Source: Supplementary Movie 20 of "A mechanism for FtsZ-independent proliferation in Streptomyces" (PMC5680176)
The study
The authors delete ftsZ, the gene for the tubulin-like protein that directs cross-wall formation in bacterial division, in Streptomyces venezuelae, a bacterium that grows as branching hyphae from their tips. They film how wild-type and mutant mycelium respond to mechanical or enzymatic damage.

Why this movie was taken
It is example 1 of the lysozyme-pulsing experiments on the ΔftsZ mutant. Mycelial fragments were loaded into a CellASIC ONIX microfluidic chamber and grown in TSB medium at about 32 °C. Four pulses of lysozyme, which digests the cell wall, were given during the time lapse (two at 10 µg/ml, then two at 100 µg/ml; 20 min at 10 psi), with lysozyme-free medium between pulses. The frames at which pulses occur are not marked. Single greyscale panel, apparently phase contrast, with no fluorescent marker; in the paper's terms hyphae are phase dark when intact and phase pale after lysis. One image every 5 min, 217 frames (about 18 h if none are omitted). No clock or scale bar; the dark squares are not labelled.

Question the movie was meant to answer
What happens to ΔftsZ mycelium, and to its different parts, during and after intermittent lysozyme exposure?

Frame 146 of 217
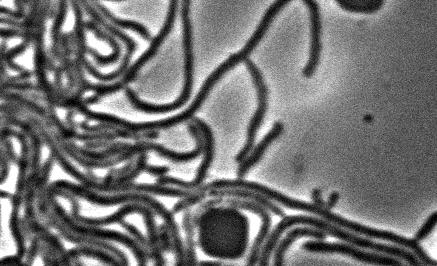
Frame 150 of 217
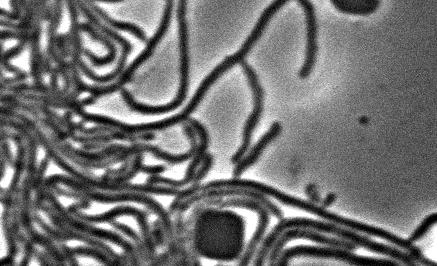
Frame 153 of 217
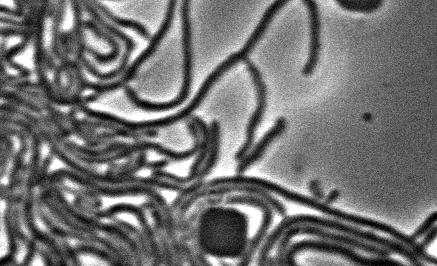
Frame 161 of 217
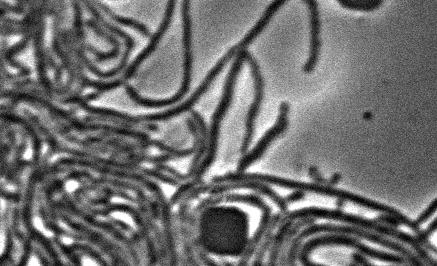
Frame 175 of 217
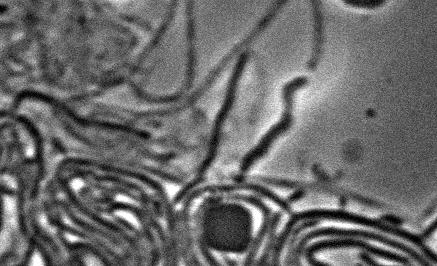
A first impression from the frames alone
A stalled branch restarts before its parent visibly lyses, so it may have become sealed before the collapse. Seen: the bud has been stalled since about frame 136. A narrower tip emerges from its end by about frame 158 and lengthens, while the parent is only starting to pale. By frame 175 the parent is a ghost but the bud is dark to its base. Inference: if arrest is shared through the cytoplasm, independent restart implies that isolation came first, perhaps by an FtsZ-independent membrane at the branch base. Survival would then depend on a seal made during the arrest rather than a plug made at bursting.

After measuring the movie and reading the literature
Surviving branch regrows while its colony slowly fades
In a filamentous bacterium that cannot build cross-walls, a stalled side branch resumed growing just as its damaged colony began to fade and about 1.5 hours before its parent filament was a ghost, so it was probably cut off early in a slow lysis, although no seal can be seen and in no movie did regrowth clearly come before the fading.

Streptomyces delta-ftsZ hyphae lack cross-walls, so damage should spread through a whole mycelium. Was a surviving branch cut off before its parent lysed? The decisive test, exchange of a cytosolic marker across the branch neck, cannot be run here. The timing test that can be run goes against an early seal: restart clearly before fading was seen in 0 of 5 events.

Seen in Movie 20: the bud grows until about frame 136, stalls, and restarts at frame 155.0 (154.5-155.5), at about 3 px per frame, as a narrow continuation of its old tip. Its parent's darkness falls from 0.71 to 0.57 to 0.00, a ghost by about frame 172, while the bud rises from 0.45 to 0.73. But the parent's fade begins at 154.0, as does the whole upper colony's. The bud therefore grew about 85 minutes before the parent was a ghost, but not before the parent began to fade.

The arrest is not one event: four upper tips stop at 130, the bud and a left branch at about 136. A neighbouring mass keeps growing, so the stall is not medium-wide. No other arrested upper-colony tip visibly restarts.

Other movies: Movie 24 restarts together with fade onset (about 99.5 against 101-102). Movie 25 restarts at about 155-156, some eight frames after onset at 147, mid-fade. Movie 22 shows no growth until after abrupt collapse at 123-124; in Movie 26 clear growth comes at 198-199, within a collapse that began at 194.5. So restart before full ghosting occurs in 3 of 5 events, the slowly fading ones, and is not needed for survival.

Untested: the cause. I infer functional isolation early in the slow leak, probably at the narrow neck visible since the bud formed. A silent earlier seal remains possible. Phase paling is late; the breach may have been the arrest. Pulse times are unmarked and no membrane is visible.

The paper prints this bud in Fig. 3a, skipping frames 138-172, shows another survivor in Supplementary Fig. 5b, and models lysis, spill, reseal and regrowth in Fig. 5. It already proposes sealing at branch points. FtsZ-independent cross-membranes, some GFP-impermeable, are known too (PMC4909990, PMC4990651). What remains is a timing detail for three events: regrowth from an existing tip can begin while the colony is still fading.

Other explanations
1. Seal made during the arrest, well before the leak (first reader's view), about 12%. For: bud darkens from somewhere in 143-163, and survivors do outlive collapse. Against: 0 of 5 early restarts.
2. A common cue, such as a pulse ending or medium change, starts the fade and frees an isolated bud, about 12%. For: coincidence within 1-2 frames in Movies 20 and 24. Against: about 8 frames of lag in Movie 25; no obvious step in the neighbouring mass. Pulse times are unmarked, so untested.
3. No seal; a still-connected branch grows on in a leaking parent, about 9%. For: hyphae of the neighbouring mass grow and later lyse. Against: those were not seen to arrest first, and this bud darkens and survives while its parent goes to 0.
4. Focus or halo artefact, about 2%. Against: tip moves over 40 px and the paper prints the same bent bud.

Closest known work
PMC5680176 (source, opened): nearest. Same event, sealing at branch sites, and regrowth from old tips in fragments. Left over: the timing of restart against fade onset.
PMC4909990 (opened, selected passages): FtsZ-independent cross-membranes in Streptomyces, 29% GFP-impermeable by FRAP; abundant in an S. coelicolor ftsZ mutant. Same idea of membrane compartments; no lysozyme damage or restart timing.
PMC4990651 (opened, selected passages): membrane subcompartments, also in the ftsZ null mutant, suggested to limit loss of contents; no live damage or restart timing.
Four searches gave nothing closer.

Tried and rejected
Two tip-length methods failed on the pale new tip and were replaced by the kymograph. The 'upper' darkness site fell on background and 'Rbud' is partly old debris; both ignored. The 'upR' window in a check and right-hand tip window in a check missed their targets and are not used. After frame 104 the Movie 24 tracker jumps to a neighbouring hypha; its hinge includes those frames, so the onset rests on the direct tip readings (141 at frame 96, 145 at 100, 155 at 104) as well. In Movie 26 the tip before 197 is hidden in a bundle. The hypha just left of the bud grows, then lyses; it looks like a refuting unsealed restarter but seems to come from the never-arrested neighbouring mass, judged by eye in a crowded area. A fixed link between restart and fade onset, kept in my first draft, is dropped because Movie 25 lags.

